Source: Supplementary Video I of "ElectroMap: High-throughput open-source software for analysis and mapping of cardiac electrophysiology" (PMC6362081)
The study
The authors present open-source software for analysing optical and electrode maps of cardiac electrical activity, and test it on simulated data, animal hearts and human recordings.

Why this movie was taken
It shows beat-to-beat analysis of a long recording. An isolated whole guinea pig heart loaded with the voltage dye Di-8-ANEPPS was electrically paced for 70 s at 5 Hz, then 8 Hz, then 5 Hz again (the rise comes after beat 48, the return at 40 s). It was imaged at 500 Hz, 64 × 64 pixels, 320 µm per pixel. The movie is not raw fluorescence: it is one panel of computed maps of the imaged heart surface, labelled by beat number and pacing rate. Colour gives APD50, the action potential duration from upstroke to 50% repolarisation, from 40 ms (dark blue) through green and yellow to 120 ms (dark red). There is no scale bar or clock in seconds; some printed labels may be the authors' comments.

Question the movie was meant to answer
Does APD50, and its pattern across the heart surface, change from beat to beat when pacing rate is changed, and if so how, when and where?

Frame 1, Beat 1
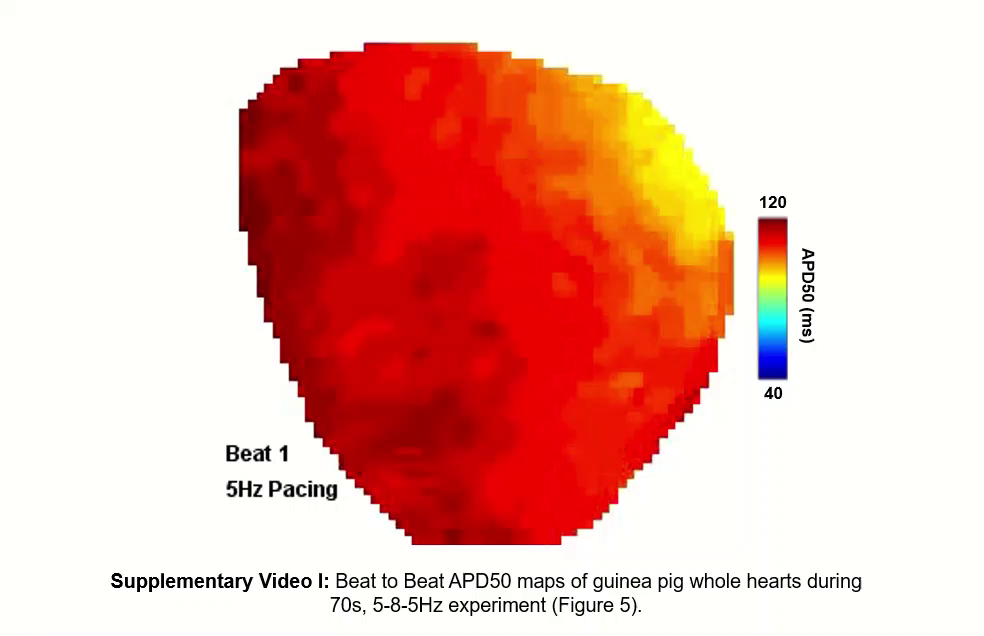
The heart's surface is made of ventricular myocytes coupled by gap junctions, so each paced impulse spreads from cell to cell and every patch fires an action potential. Sodium current drives the upstroke. In guinea pig ventricle, L-type calcium current then holds a long plateau until the delayed-rectifier potassium currents IKr and IKs, joined late by IK1, repolarise the cell. APD50, taken from the voltage dye, reports mainly how long that plateau lasts.

The experiment will cut the cycle from 200 ms (5 Hz) to 125 ms (8 Hz), then restore it. Ventricle normally shortens its action potential at faster rates, preserving time for channel recovery, calcium removal and filling; the question is how quickly and evenly this heart does so.

At beat 1, under 5 Hz pacing, repolarisation is slow and graded across the surface. Most myocardium sits at roughly 105–115 ms, one lateral margin approaches 120 ms, and the opposite shoulder, near what is probably the base, repolarises earliest, at about 90 ms. That smooth gradient probably reflects regional differences in potassium and calcium currents, although curvature or signal quality at the edge could contribute. With plateaus this long, 8 Hz would leave little diastole unless they shorten.

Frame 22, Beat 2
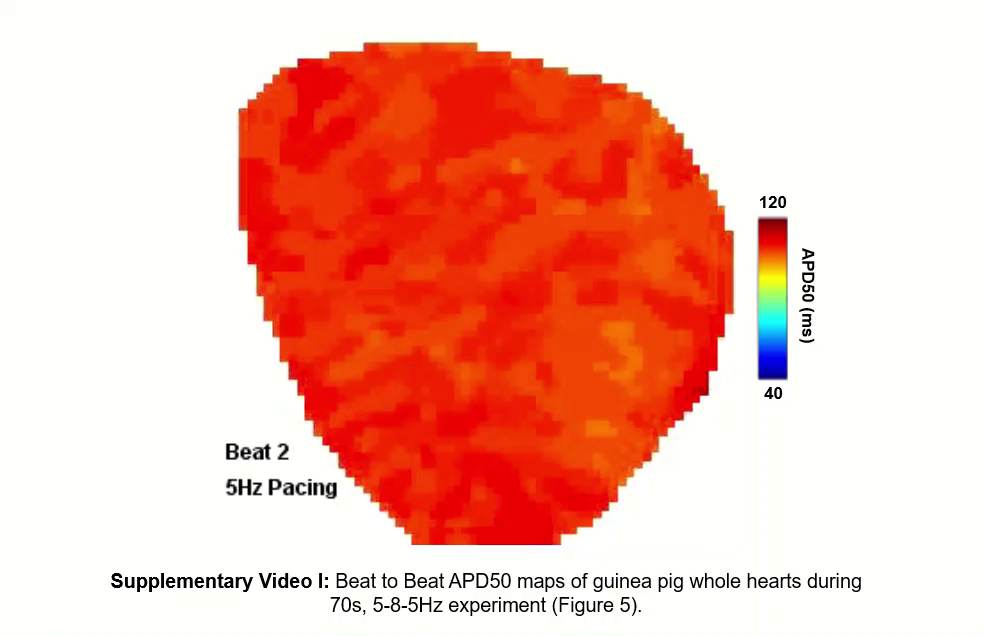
The ventricle now repolarises almost in unison although pacing is still 5 Hz. By beat 2 most myocytes have an APD50 of about 104-110 ms, and the strong gradient of beat 1 is nearly gone. The early-repolarising shoulder has lengthened by about 10-15 ms while the opposite margin has shortened by about 10 ms. A rate response should push most regions the same way, so these opposing shifts point to something else.

Fixed regional differences in channel expression alone cannot explain a spread of over 20 ms that vanishes within one 200 ms cycle, although a weaker underlying gradient could remain. Beat 1 may have followed a different interval or activation route, altering electrotonic loading, but a baseline or filtering error at the start of the recording is at least as likely. The remaining patchwork differs by only a few milliseconds, close to the 2 ms sampling step. Two such unlike beats cannot show what this heart does at a settled 5 Hz; neither should yet serve as the reference.

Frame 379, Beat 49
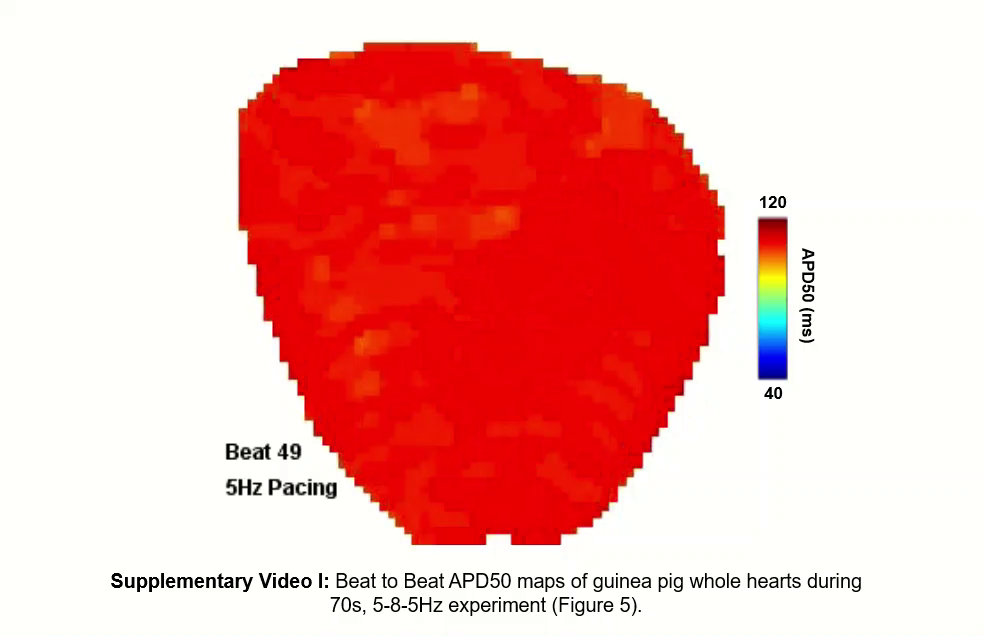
Under steady 5 Hz pacing the ventricle holds a settled plateau and then lengthens it abruptly, in one beat, at the scheduled rate change. From beat 3 to beat 46 the heart-wide APD50 stays near 103 ms, varying by only about half a millisecond from beat to beat with no trend; single beats such as 41 and 47 run 1-2 ms long and fall back at once. A modest gradient is stable too: one lateral wall and the presumed apex last about 105-107 ms, the opposite margin about 99-101 ms. Its persistence suggests a regional difference in repolarising currents or coupling, weaker than beat 1 implied.

Beat 48 is still ordinary at about 102 ms, but at beat 49 almost all tissue reads 108-112 ms and the gradient is nearly erased. Restitution predicts that a premature beat would shorten, so this is not the expected response to 8 Hz, and the label still reads 5 Hz. A brief pause as the stimulator switched could have lengthened the action potential by allowing fuller calcium-current recovery and delayed-rectifier deactivation. The large flat area could equally mean that altered beat timing upset the APD measurement.

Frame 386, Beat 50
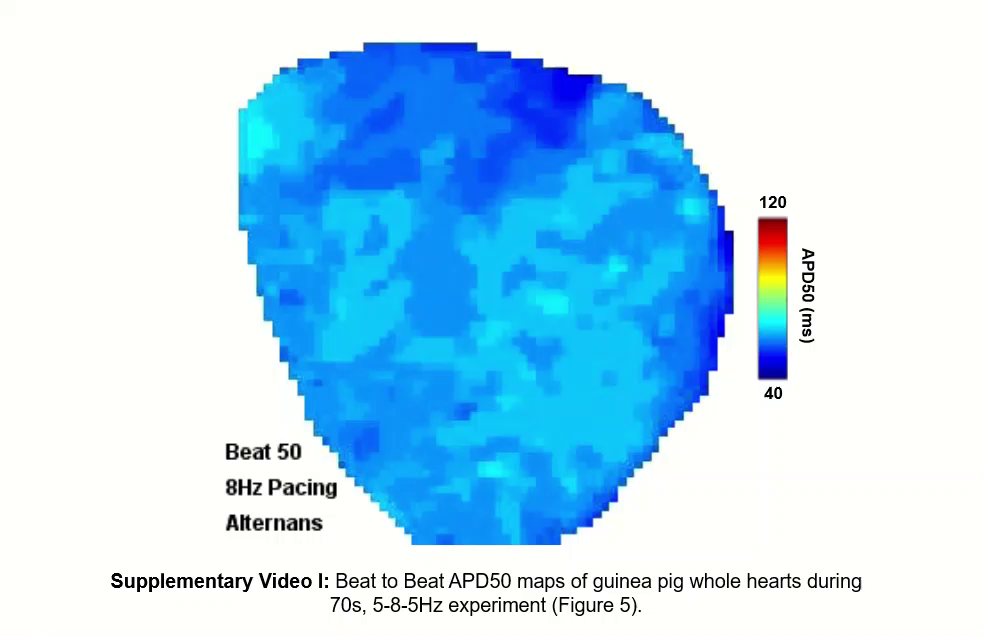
The ventricle now fires a much briefer action potential at its first mapped 8 Hz beat: APD50 falls from about 110 ms to roughly 60-67 ms over most of the surface, in a single cycle. That is too fast for slow ionic adaptation and fits restitution. A long beat 49 inside a 125 ms cycle would leave almost no diastole, so L-type calcium channels have probably not recovered, some delayed-rectifier current is probably still active, and a smaller calcium release would drive less inward sodium-calcium exchange. An upstroke starting before full repolarisation could also exaggerate the fall, by reducing measured amplitude.

Repolarisation is also less uniform. Parts of the presumed base and one lateral margin drop to about 45-55 ms, while the opposite basal shoulder stays near 70 ms, probably reflecting unequal recovery, though the edges are less certain.

The authors label this alternans, but one long-short pair cannot establish it; beat 51 should lengthen again.

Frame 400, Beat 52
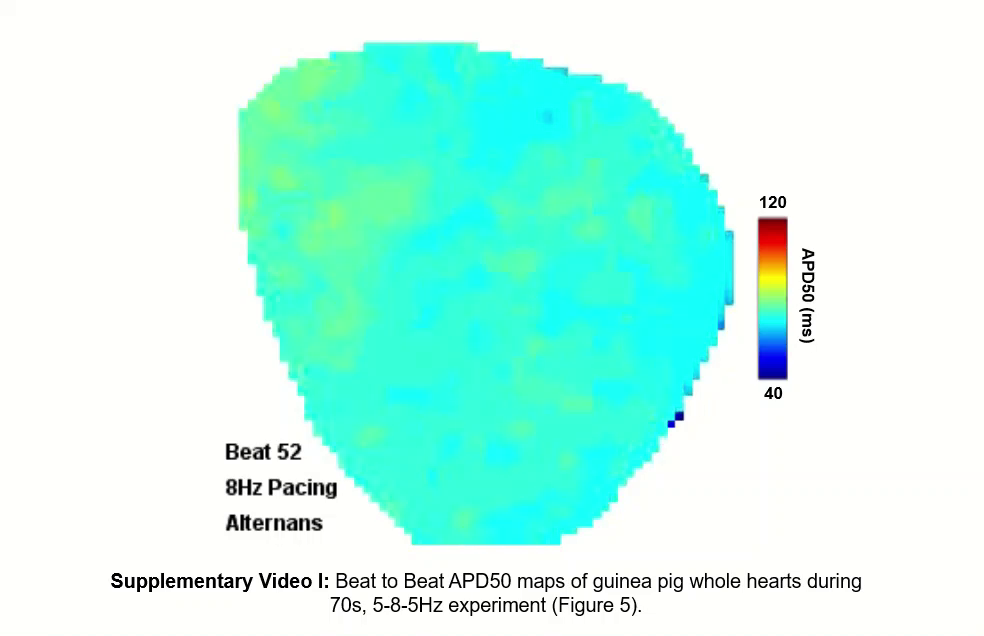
The ventricle now alternates as a whole, supporting the authors' alternans label: after short beat 50, APD50 rebounds to about 90-100 ms at beat 51, then falls to about 70-78 ms at beat 52. With the cycle fixed at 125 ms, a brief action potential leaves more diastole, so L-type calcium channels can recover and delayed-rectifier current can deactivate further, prolonging the next plateau, which then cuts into the following diastole. Alternating calcium release could reinforce this, but voltage maps cannot show it.

The swing is shrinking, from roughly 47 ms to 33 and then 23 ms, as expected if the system is settling towards a plateau compatible with 8 Hz. Every region changes in the same direction, so alternans is spatially concordant, though unequal. The lateral margin shortest at beat 50 becomes among the longest at beat 51, as local restitution predicts, but the presumed base does not, so recovery time alone is insufficient. Beat 52 is again fairly uniform, apart from a slightly longer basal shoulder.

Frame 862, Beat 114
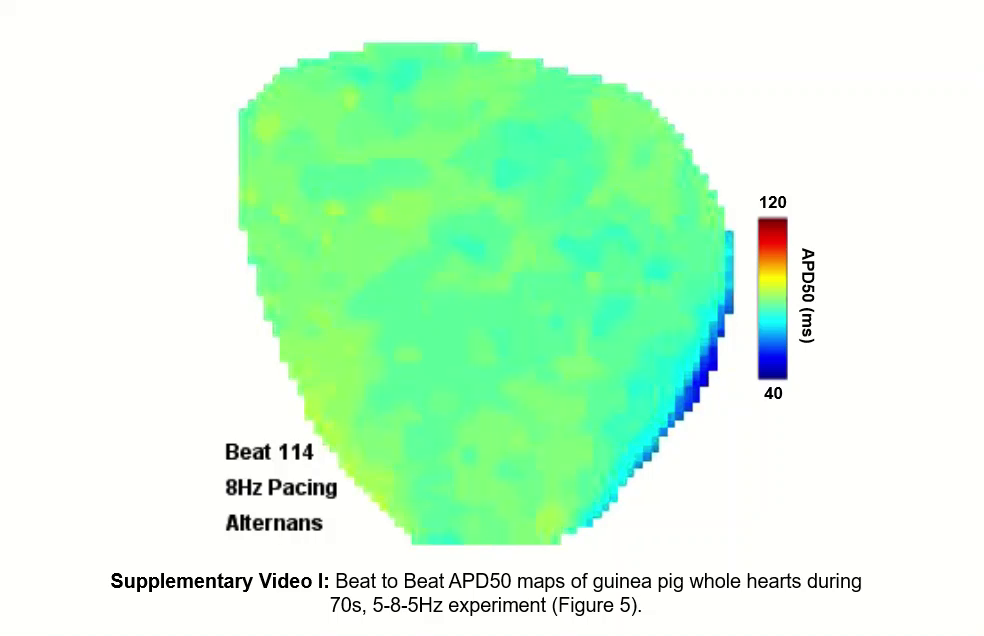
Over about 8 s at 8 Hz, the ventricle settles into a small alternans that keeps shrinking but never stops. Every beat from 53 to 114 is the opposite of the one before: odd beats are long, even beats short. Even beats lengthen from about 74 ms at beat 52 to 80 ms by beat 60, then slip to 78-79 ms; odd beats shorten from about 90 ms at beat 53 to 84 ms by beat 63 and 82 ms by beat 113. The long-short difference therefore falls quickly from about 22 ms to 5 ms within ten beats, then slowly from about 3.7 to 3 ms. No such parity existed at 5 Hz. A lasting difference could reflect restitution, alternating calcium release, or both; in canine ventricle, alternans can arise independently of restitution slope (PMC8371021).

Alternation is in phase across essentially the whole surface but unequal: about 4-5 ms in the presumed apex and the later-described short-APD lateral side, and only 1.5-2 ms at the presumed base and the opposite wall. That side's outer strip drops to about 48-66 ms at beat 114. It also dips on odd beats, such as 63, 103 and 105, and is normal again on the beats around 114, so this is probably motion or dim signal rather than growing local alternans.

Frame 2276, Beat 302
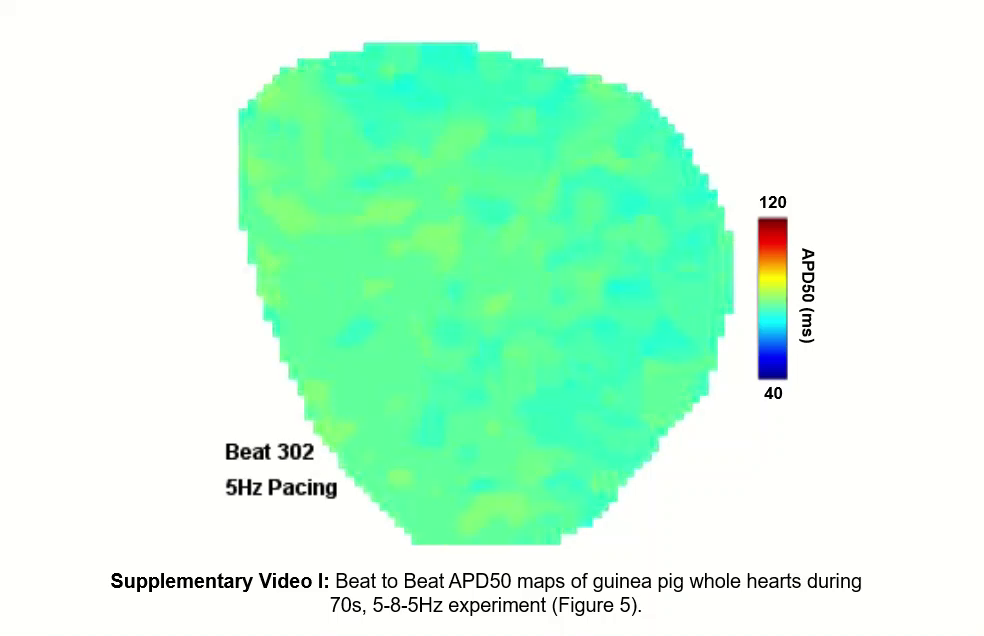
Through the rest of the 8 Hz train, the ventricle keeps its small alternans while the plateau slowly shortens. Long and short beats alternate without a single exception. Odd beats drop from about 81-82 ms around beats 115-145 to 80 ms near beat 177 and 78-79 ms by beat 271; even beats drop from about 79 to 77 ms. The gap narrows from about 2.5 to 1.8 ms but does not close. It is widest at the presumed apex, about 3 ms, and only about 1 ms at the presumed base, so some regions are less stable at this rate, but the phase is shared by nearly all tissue.

The slow shortening, over many tens of beats, is too gradual for restitution. Sodium loading with greater outward pump current is a reasonable guess: in a human ventricular model, sodium accumulation is the main cause of rate-dependent shortening (PMC3102752).

The margin that collapsed at beat 114 usually matches its neighbours, and later outliers there are both short and long, so they are probably edge errors. At beat 302 the label already reads 5 Hz, yet APD50 is about 77 ms, just where the short even beats lie. This beat probably still followed a 125 ms interval, so a longer diastole has not yet acted.

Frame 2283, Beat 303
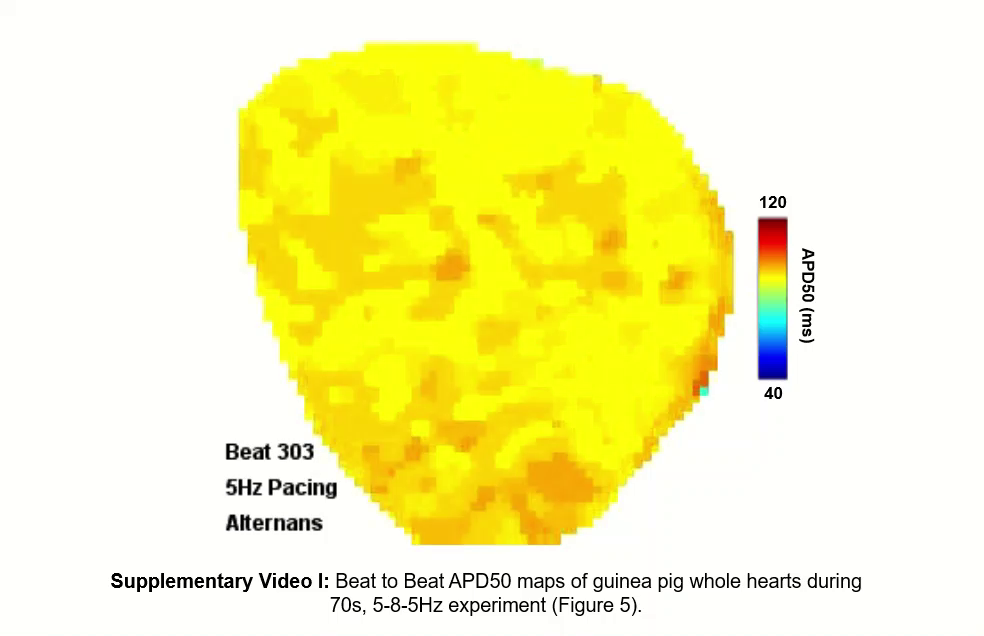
The ventricle lengthens its action potential across the whole surface in a single beat, from about 77 ms at beat 302 to roughly 90-93 ms at beat 303. So quick a change fits restitution: a longer diastole after a short action potential lets L-type calcium channels recover and delayed-rectifier current deactivate. Beat 303 is therefore probably the first to follow a longer interval.

The presumed apex and a thin lateral margin gain most, about 16-19 ms against 13-14 ms elsewhere; the apex reaches about 94 ms and the margin somewhat more. These are also regions where the 8 Hz alternans was largest, which suggests a steeper dependence on recovery time there, though the edge is less certain.

The authors label this alternans, and odd beats were already the longer ones, but this rise also fits a rate step alone; beat 304 must shorten to support it. The myocardium remains about 12 ms below its earlier 103 ms, so some slower memory probably persists.

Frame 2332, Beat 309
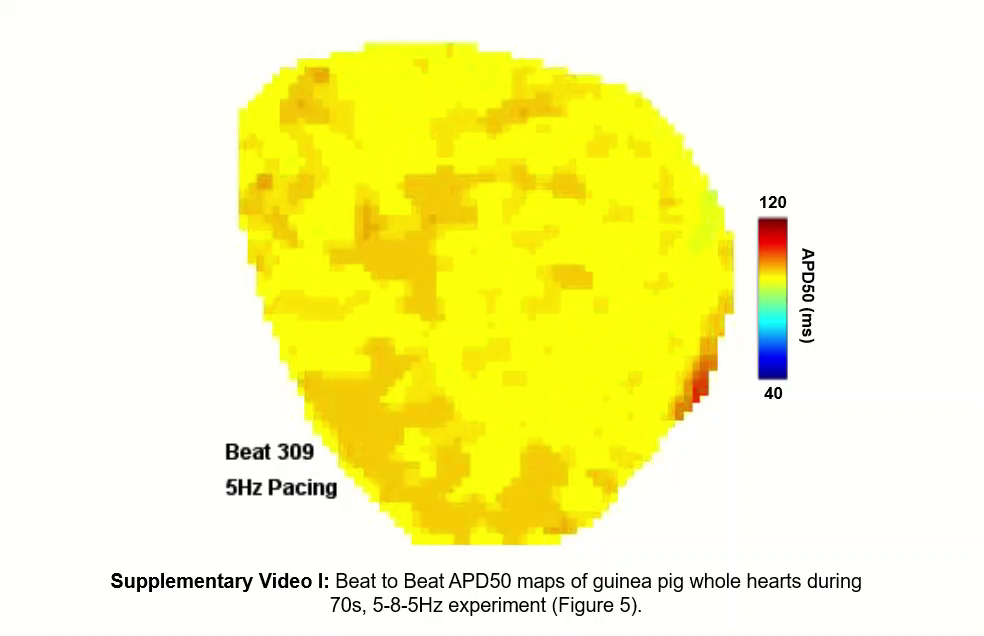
The ventricle takes one small step back and then stops alternating. APD50 falls by about 1.6 ms at beat 304, to about 90 ms, then edges up by only about 1 ms by beat 309, with no long-short pattern. The rise at beat 303 therefore looks like the step to a longer cycle with a slight overshoot, which could be the last trace of alternans or the brief notch also described after abrupt rate changes in human ventricle (PMC3102752). The authors keep their alternans label to beat 308 and drop it at 309, although any swing was already too small to see here.

With 200 ms between beats, small APD changes barely alter recovery of calcium and potassium currents, so restitution probably lies on its flat part. Calcium stores also probably have time to refill evenly.

The plateau remains about 12 ms below its earlier 103 ms, consistent with slower memory such as sodium loading. The gradient is almost flat: the presumed apex and one lateral wall are only about 1-3 ms longer than the opposite side, less than before fast pacing. That side's narrow prolonged strip at beat 309 is absent at beat 308, so it is probably edge error.

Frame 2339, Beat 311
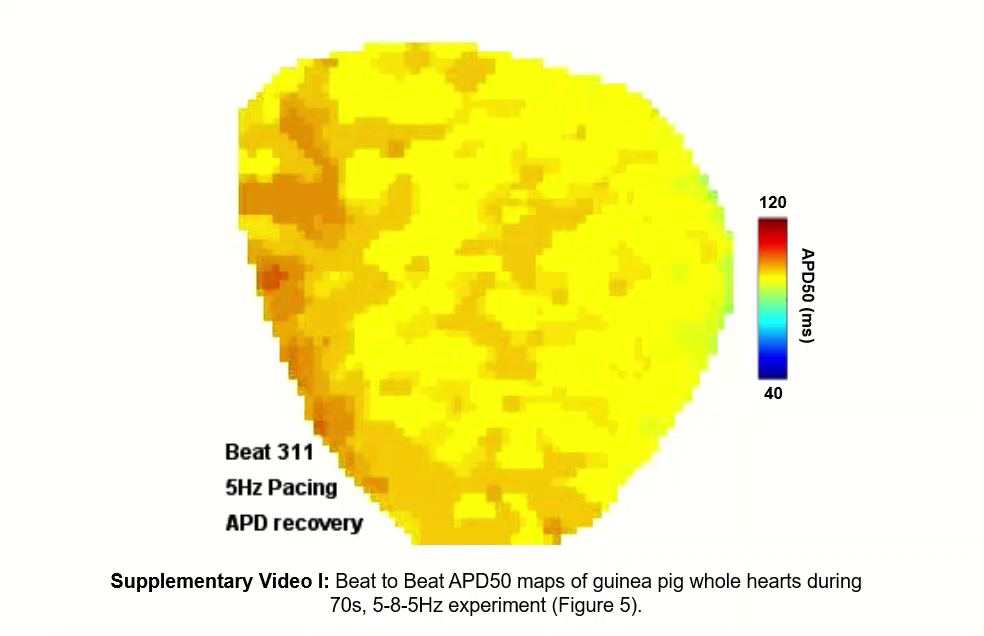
The ventricle is probably only at the start of a slow recovery: the authors now label "APD recovery", but over these two cycles (0.4 s) the typical myocyte stays at about 90 ms. That is expected if the remaining shortfall reflects sodium loading or altered calcium handling, since the sodium-potassium pump would need many seconds to clear accumulated sodium. Recovery must therefore be judged over many beats.

What does change is local. A central patch reaches about 97-100 ms at beat 310, then fades. On the opposite lower margin a narrow strip reads about 103-114 ms at beat 310 and only 80-89 ms at beat 311. Gap-junction coupling should smooth so sharp a step between neighbouring cells, and such a reversal within one cycle suggests the contracting heart moving a dim edge.

At beat 311 the first lateral wall lengthens by about 5 ms, to roughly 94-100 ms. This change is broad rather than a thin strip, so it may be a real regional gain, the first of the recovery, although motion could produce it too. Whether it lasts will tell the two apart.

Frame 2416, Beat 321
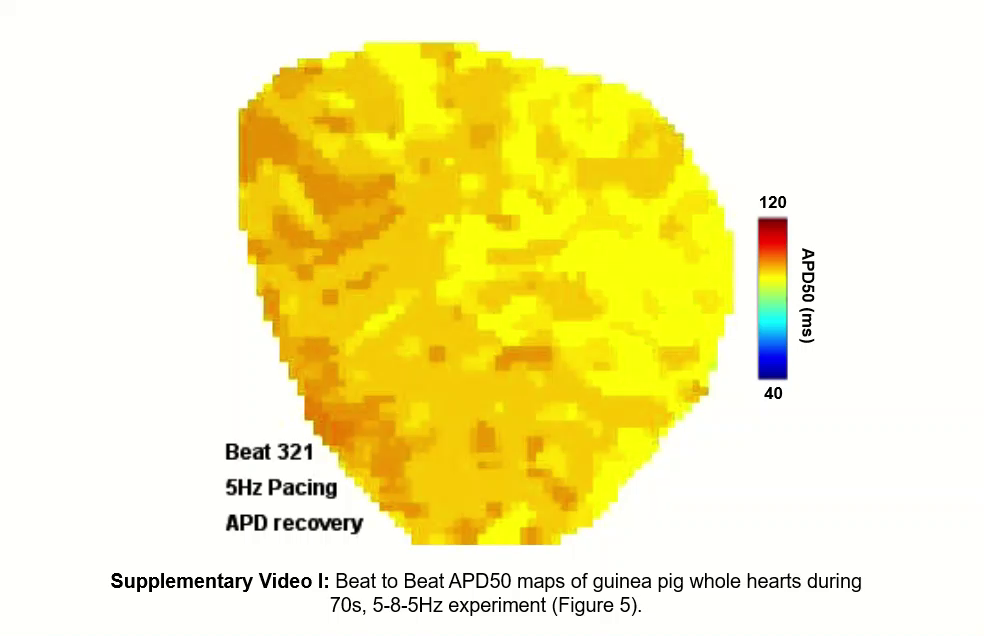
The ventricle now shows the first clear sign of slow recovery: over ten beats (about 2 s) at steady 5 Hz, myocytes with an APD50 of about 94 ms or more spread from roughly a third to over half of the surface. The rise is not smooth, since beat 314 slips back, and most central gains are about one 2 ms sampling step, so the evidence is the growing area.

The recovery is uneven. The first lateral wall keeps the step it made at beat 311, staying at about 94-97 ms, some 5 ms above its value just after the switch. The presumed apex has gained about 3-4 ms and the central myocardium about 2 ms, while the opposite margin is still near 90 ms. A travelling signal is unlikely over seconds; regions probably shed the effects of fast pacing at different speeds.

With the cycle fixed, fast restitution should already be complete, so this creep fits slow ionic memory. As intracellular sodium falls, outward sodium-potassium pump current would fade and the plateau lengthen, though neither is measured and signal drift remains possible. Most tissue still falls well short of its earlier 103 ms.

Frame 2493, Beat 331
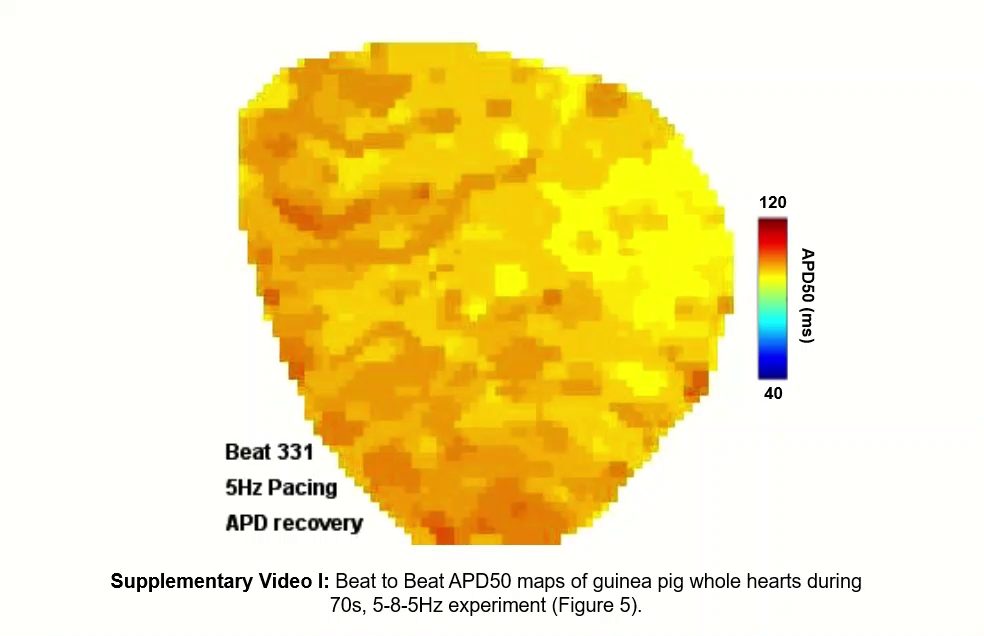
The ventricle keeps lengthening its plateau at a fixed 5 Hz. Myocytes with an APD50 of about 94 ms or more now cover about four fifths of the surface, while those still near 90-92 ms lie mainly along the opposite lateral margin. Heart-wide APD50 is about 95 ms, some 5 ms above beats 304-305, ten times the usual half-millisecond scatter of the average between beats, so the slow recovery is real.

It does not advance equally. Since the switch the first lateral wall has gained about 7 ms, the presumed apex about 6 ms, the centre and base 4-5 ms, and the lagging margin only about 2 ms. The apex, at about 98-101 ms, is still below its own earlier 105-107 ms. The wall and apex began barely longer than the rest, so they are probably recovering faster, and the side-to-side gradient that fast pacing flattened is reopening.

Fast restitution would not take some 28 beats, so a slower process, such as falling intracellular sodium reducing pump current, remains the better guess. Slow decline of extracellular potassium in the narrow clefts between cells could contribute. Regional differences in either could set the local pace.

